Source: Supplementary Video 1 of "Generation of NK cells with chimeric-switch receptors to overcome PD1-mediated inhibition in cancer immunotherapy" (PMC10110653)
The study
The authors give human NK cells receptors that join the outer part of PD1 to activating signalling domains (such as DAP10 or DAP12), and test how these cells respond to tumour cells with or without the PD1 ligand PD-L1.

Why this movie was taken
It belongs to the 3D co-culture assay. 786-O human renal carcinoma cells expressing tdTomato (red) formed a spheroid over 72 h in a low-attachment well (30,000 cells seeded); 3,000 NK-92 cells, which carry no red label, were then added. Red intensity is used as a measure of living tumour cells. From the file order this is probably unmodified (wild-type) NK-92 with a PD-L1+ spheroid, but neither the caption nor the frames say so. Single panel, greyscale transmitted light with red overlay, IncuCyte S3. Printed clock 0 to 2 days; the methods state imaging every 4 h, but the file has 20 frames. Scale bar 1 mm; field 4.34 x 3.25 mm.

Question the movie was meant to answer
Over two days with NK cells, does the spheroid's red signal, size or shape change, and how are the surrounding cells distributed over time?

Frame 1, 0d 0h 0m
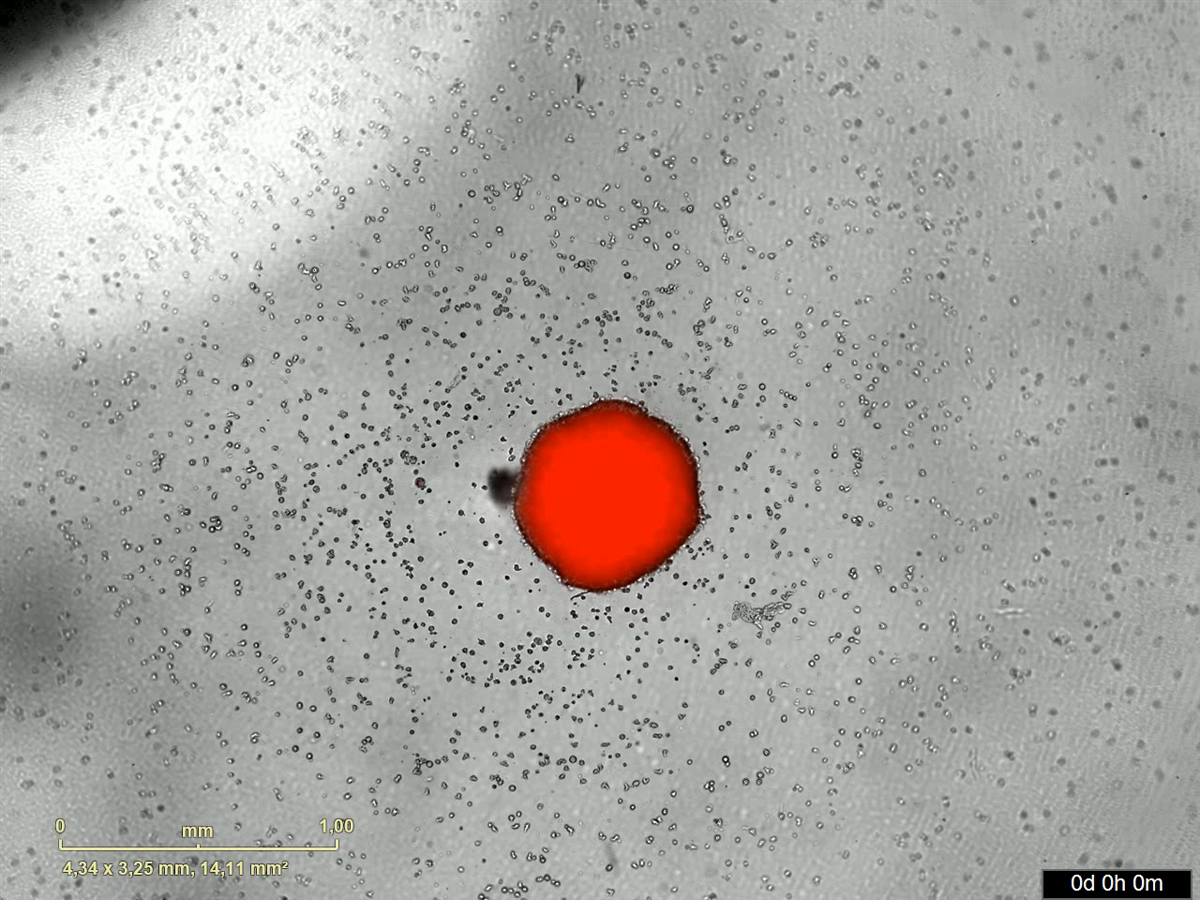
The tumour here is a compact ball of 786-O renal carcinoma cells, about 0.65-0.7 mm across, whose cells adhered to one another over three days because the well offers no surface to grip. Living tumour cells make and retain cytosolic tdTomato; if their membranes rupture the protein escapes, so loss of signal would report death. The unlabelled single cells around it are presumably mostly the added NK-92 cells. In other work, NK-92 cells kill by contact, forming a synapse and releasing perforin and granzymes, so they must first reach the spheroid and would attack its outer layer first. The study asks whether a PD1 switch receptor turns PD-L1 on the tumour into an activating signal; this well is probably the unmodified control. With about one NK cell per ten tumour cells seeded, visible damage would need repeated killing or NK-cell expansion.

At time zero the spheroid is intact, with a smooth, slightly angular outline and strong tdTomato throughout, although the centre looks saturated and could hide early losses. The surrounding cells lie scattered, singly or in small groups, with no dense cuff at the tumour. Small rounded cells stud its rim, but they could be tumour or NK cells. A dark, unlabelled clump beside it is of uncertain identity.

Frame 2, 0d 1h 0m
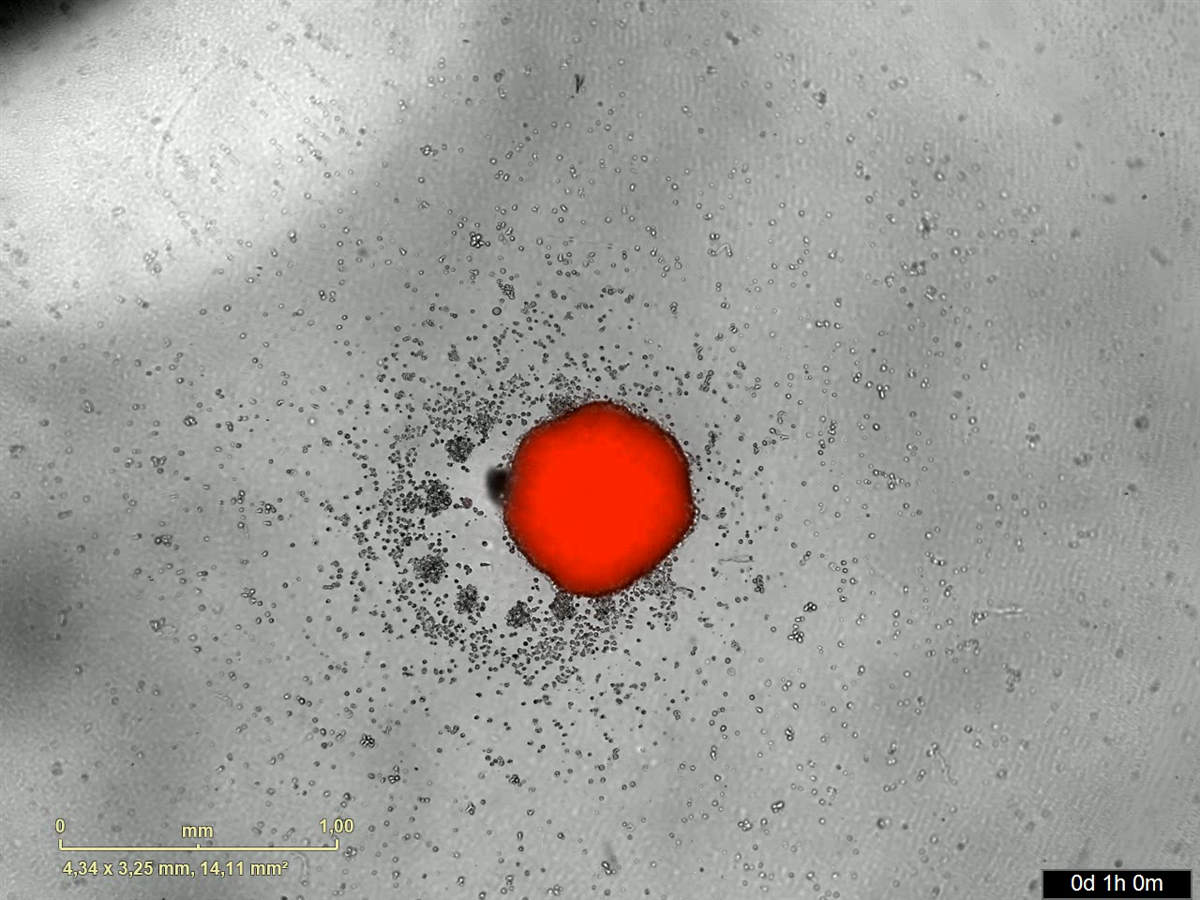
The unlabelled cells, presumably mostly NK-92, have gathered around the tumour and begun sticking to one another. The outer field has thinned, and a lopsided arc of cells now holds several clumps about 0.1 mm wide. One hour is too short for division to explain this. NK-92 cells are known to grow in clumps, so cells brought close together probably adhere, each cluster drawing in its neighbours.

Gathering need not mean homing. Cells may simply be settling and sliding down a curved well floor: a faintly tdTomato-positive particle, probably a stray tumour cell, also appears to have moved about 0.15 mm inward. Chemotaxis remains possible, but most clusters on the side with the dark clump stop short of the tumour across a nearly clear gap, while others already touch its rim.

The spheroid keeps its size, outline and strong tdTomato, so contact has begun without detectable killing. Its small shift, with the dark clump still beside it, suggests passive movement.

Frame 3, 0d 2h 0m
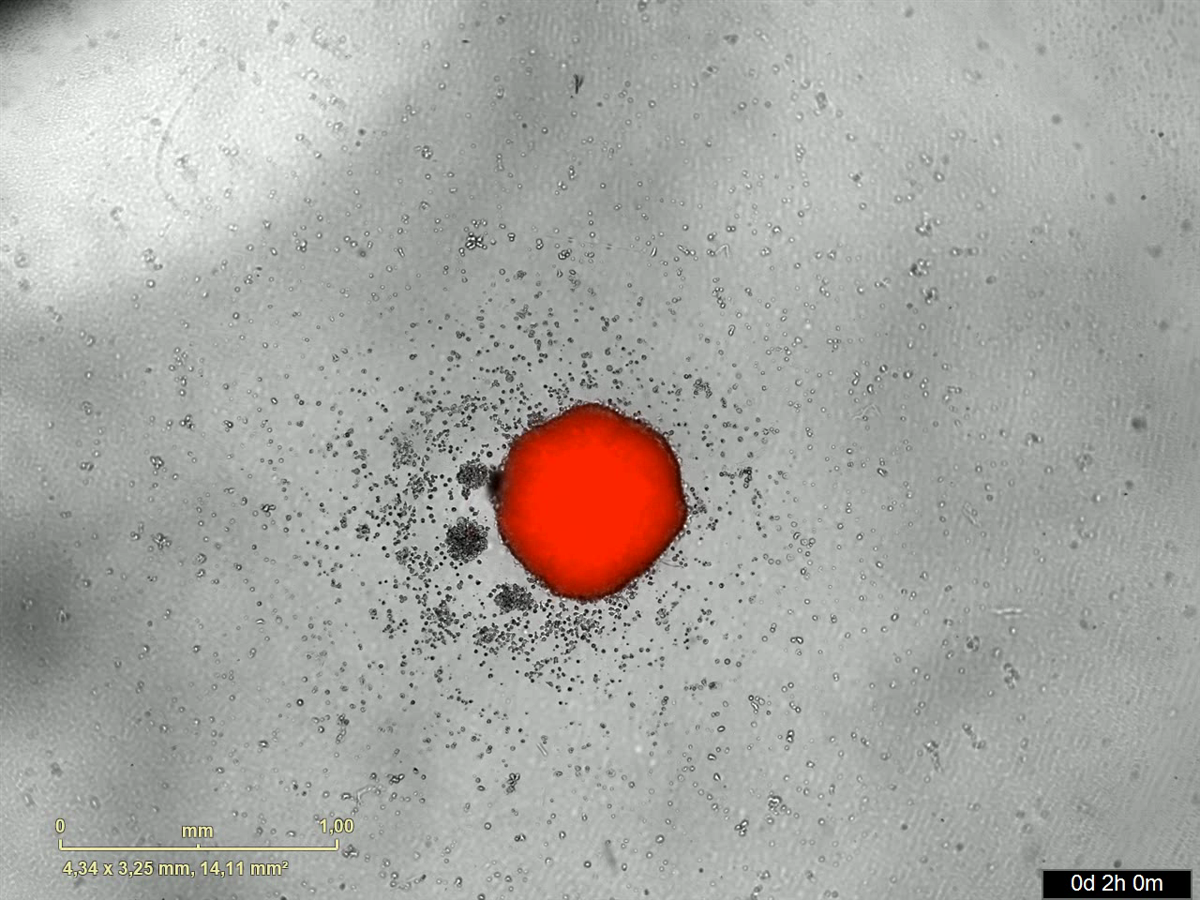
The unlabelled cells, presumably NK-92, are consolidating: several small clusters have become fewer, tighter aggregates, the largest about 0.15 mm across, while looser groups begin forming in the arc behind. The largest probably arose by fusion of two neighbours, since it sits between their former positions and nearer the tumour. Cells that stick to each other pull the aggregate into a compact ball, and collisions then merge balls. Faint tdTomato specks inside it suggest it swept up the stray tumour cell or its debris; whether that cell is being killed cannot be told.

The aggregates moved inward about 0.1 mm in an hour, which fits sliding down a curved floor or active crawling. Contact with the tumour is not yet lasting: compact clusters that touched its lower rim are no longer there, having probably merged or loosened, so my earlier "contact" need not mean firm conjugation.

The spheroid keeps its size, outline and strong tdTomato, so no killing is detectable. It shifted slightly toward the aggregates, probably passively.

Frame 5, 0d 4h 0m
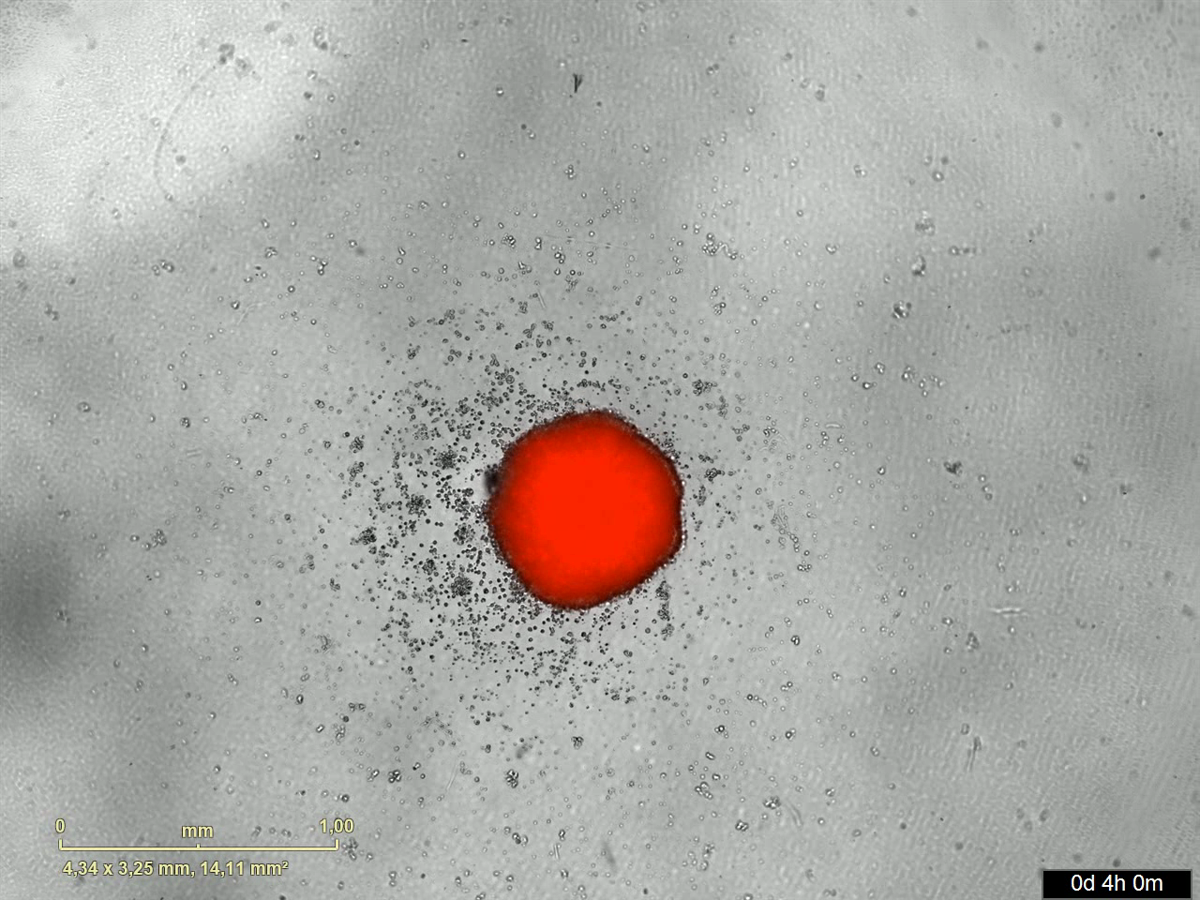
The largest aggregates, presumably NK-92, have reached the tumour and disappeared at its edge. By 3 h one of them had moved about 0.1 mm to press against the near side and was partly overlapped by it. By 4 h all three had gone from the gap, while the spheroid's margin on that side looks broader and darker. They probably spread over the tumour or lie under its overhanging edge, although they could have broken up, so lasting adhesion is not shown. If NK and tumour cells do stick, a clump would spread over the surface and bring many killers into contact at once. The same route may explain the clusters that vanished from the lower rim by 2 h, which I put down to merging or loosening.

A second set of smaller clusters, under about 0.1 mm, is now condensing in the vacated space as the outer field thins further, so gathering and clumping continue.

The tdTomato ball has not shrunk; it is about 2% wider than at 2 h and 3-4% wider than at the start. Slight flattening, focus or growth could each do this. The darker edge could be unlabelled cells covering the tumour rather than tumour death, so killing is still not detectable.

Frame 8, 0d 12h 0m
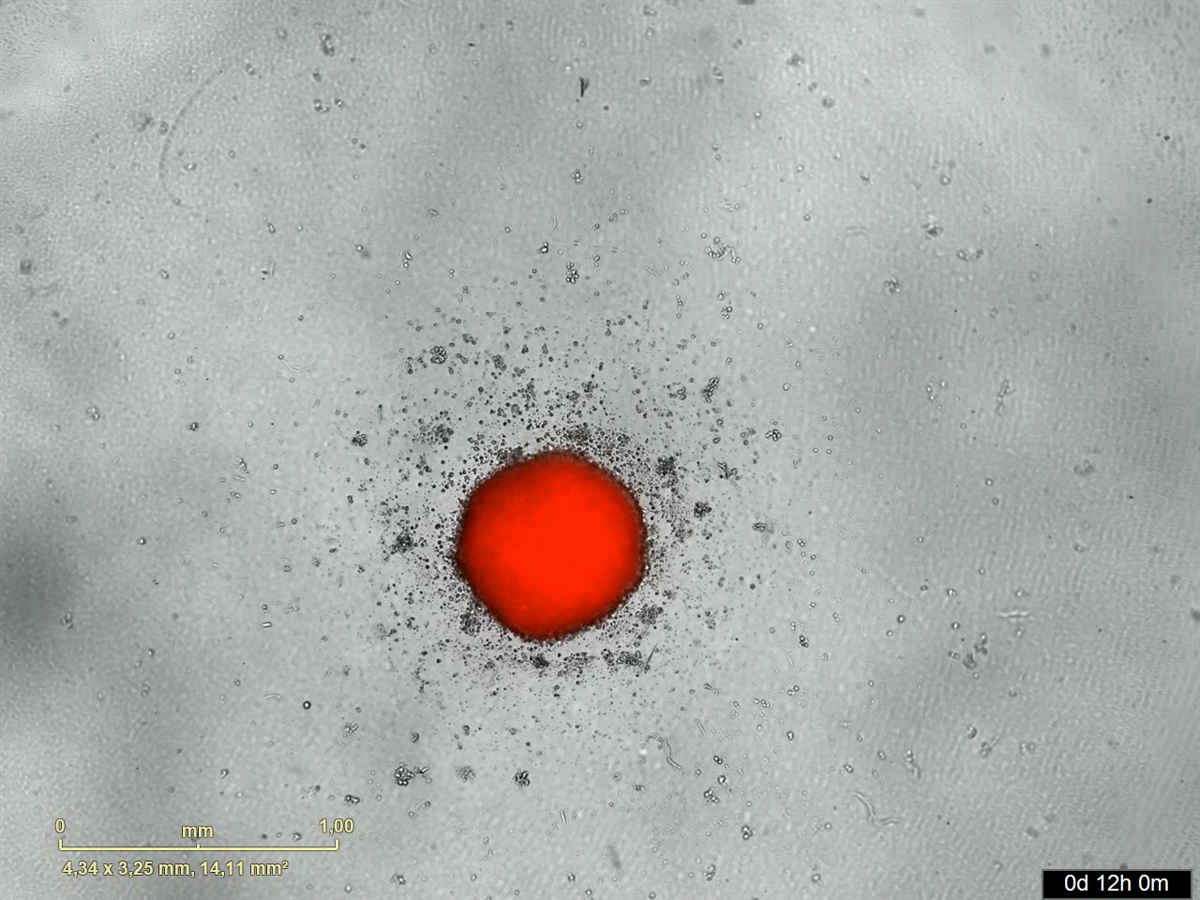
The unlabelled cells, presumably mostly NK-92, now surround the tumour instead of crowding one side, and small clusters have formed among a thinning population of single cells. Part of this change comes from the tumour's own movement: it shifted about 0.18 mm, with nearly half of that between 5 and 6 h, and two large clusters beside it vanished as its edge advanced over the place where they lay. The spheroid may simply cover clusters on the floor, so disappearance at its edge does not prove lasting adhesion. The dark clump has also gone from the edge, probably covered or absorbed.

By 12 h fine particles lie among the cells near the rim. They may be fragments of dying cells, but without label their source, NK or tumour, is unknown.

The tumour's early widening has reversed: its tdTomato outline was widest at about 5 h and is now 3-4% narrower, back to its starting width, and its outer zone looks slightly dimmer. That would fit early loss of surface tumour cells, but tightening of the spheroid, overlying cells or focus could look the same. Substantial killing is still not evident.

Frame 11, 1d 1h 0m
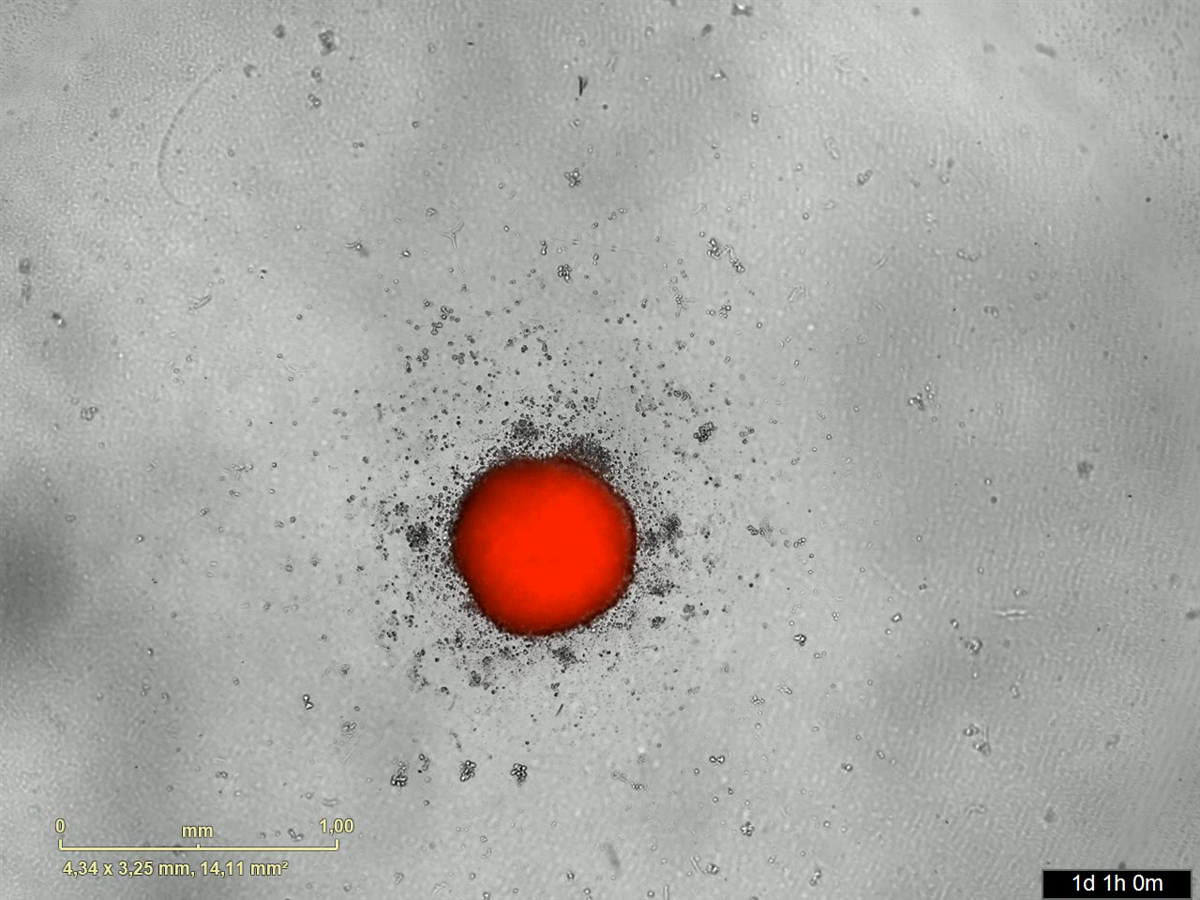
The tumour is slowly dimming at its surface, while the unlabelled cells, presumably mostly NK-92, settle into a closer cuff. Its tdTomato outline has narrowed by about 3% since 12 h, and its corners have rounded. The outer zone is dimmer, most clearly along one flank, and fine particles have built up around the rim. The dark outer outline has hardly changed, so the layer without clear tdTomato has thickened by roughly 0.01 mm, about one cell or less. That argues against simple compaction and fits either limited killing of surface cells or unlabelled cells covering them. Most of the tumour still retains tdTomato, though the saturated core could hide inner losses.

By 24 h a large aggregate lies against the upper rim and is still there at 25 h. The tumour has barely moved, so here the cells probably came to it, and adhesion is more plausible than in earlier contacts. On another side, a compact cluster moved about 0.05 mm inward between 18 and 24 h, roughly halving the gap to the rim. Gathering is not general: three clusters much farther out hardly moved in 13 h. The unlabelled cells have not obviously multiplied, so cluster growth probably reflects merging.

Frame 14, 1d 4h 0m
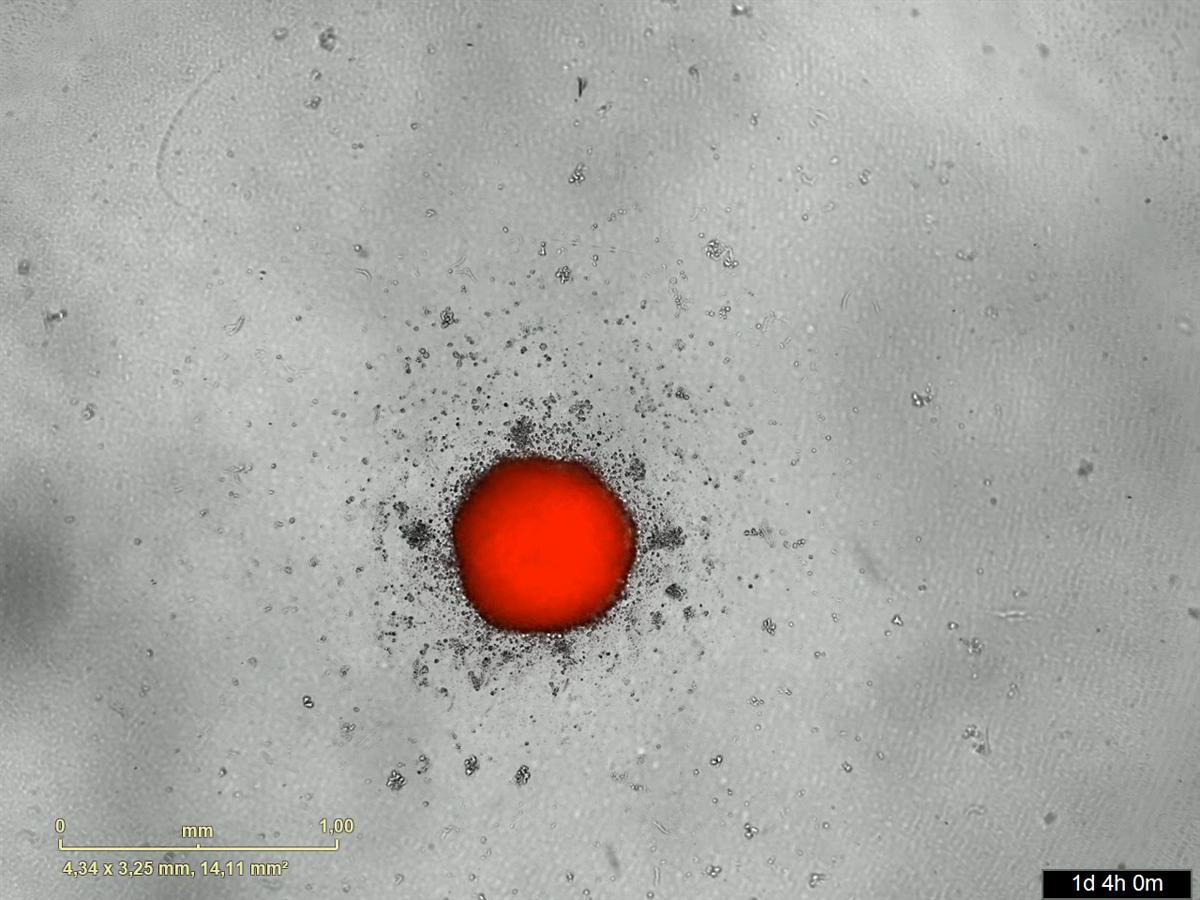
The unlabelled cells, presumably mostly NK-92, keep regrouping around a tumour that hardly changes. The large aggregate on the upper rim shrank as the tumour shifted about 0.02 mm toward it by 26 h, and was gone by 27 h. It did not reappear when the tumour slid back by 28 h, so cover alone is an incomplete explanation; its cells probably dispersed or spread along or under the tumour. This weakens my 25 h suggestion of adhesion there.

Elsewhere clusters both form and break up. Two small clumps on one flank joined within an hour and stayed beside the rim. Between 26 and 27 h one outer cluster moved about 0.1 mm inward, while another compact one vanished from its place; a looser group then appeared near the rim on that side, though whether it is the same cells cannot be told. The three distant ones stayed put, so any attraction is not uniform.

The spheroid's size and tdTomato are steady to within about 1-2%, so further killing is not detectable. Small refractile bodies along its lower edge could be rounding tumour cells, attached NK cells or a focus effect.

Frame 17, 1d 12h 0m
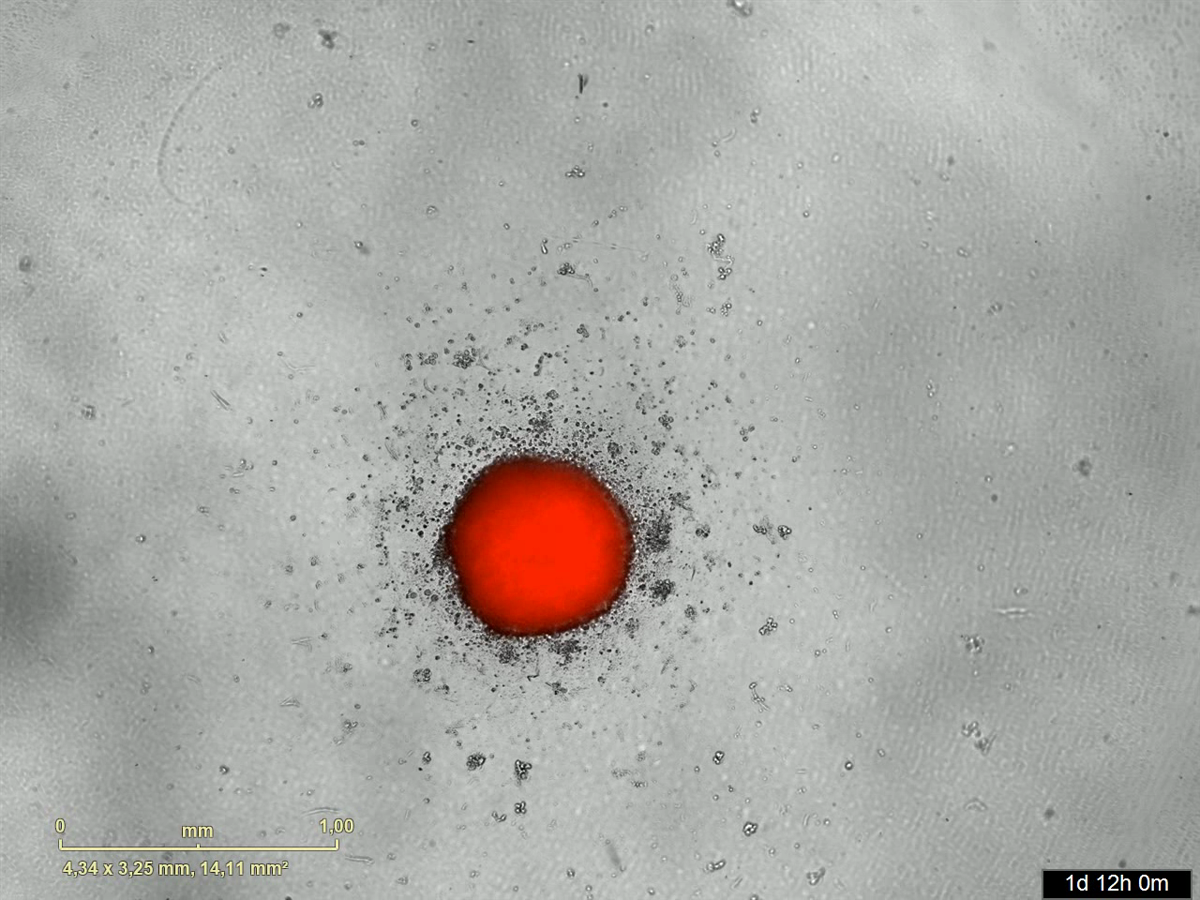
The NK cell clusters, as I presume they are, show local attraction but no uniform homing to the tumour. One cluster, centred about 0.14 mm from the left rim at 28 h, touched the rim by 30 h, closing the gap fastest in the first hour. It covered about 0.05 mm while the tumour's edge advanced about 0.02-0.03 mm toward it, so both closed the distance, the cells doing more of it. By 36 h the cluster was gone, leaving a dark bulge on the tumour margin, so its cells probably stuck there. Active crawling or sliding on a curved floor could both explain the approach.

The cluster above the tumour instead drew slightly away and loosened, while two on the opposite flank held together beside the rim. Farther out, one of the three static clusters has left its place, so clumping is reversible.

The tdTomato ball has not shrunk since 28 h; it is, if anything, 1-2% larger, and tdTomato is strong apart from the dim margin. The narrowing seen by 25 h has therefore not continued. Contact still has not produced further detectable tumour loss, though tumour growth could offset limited killing.

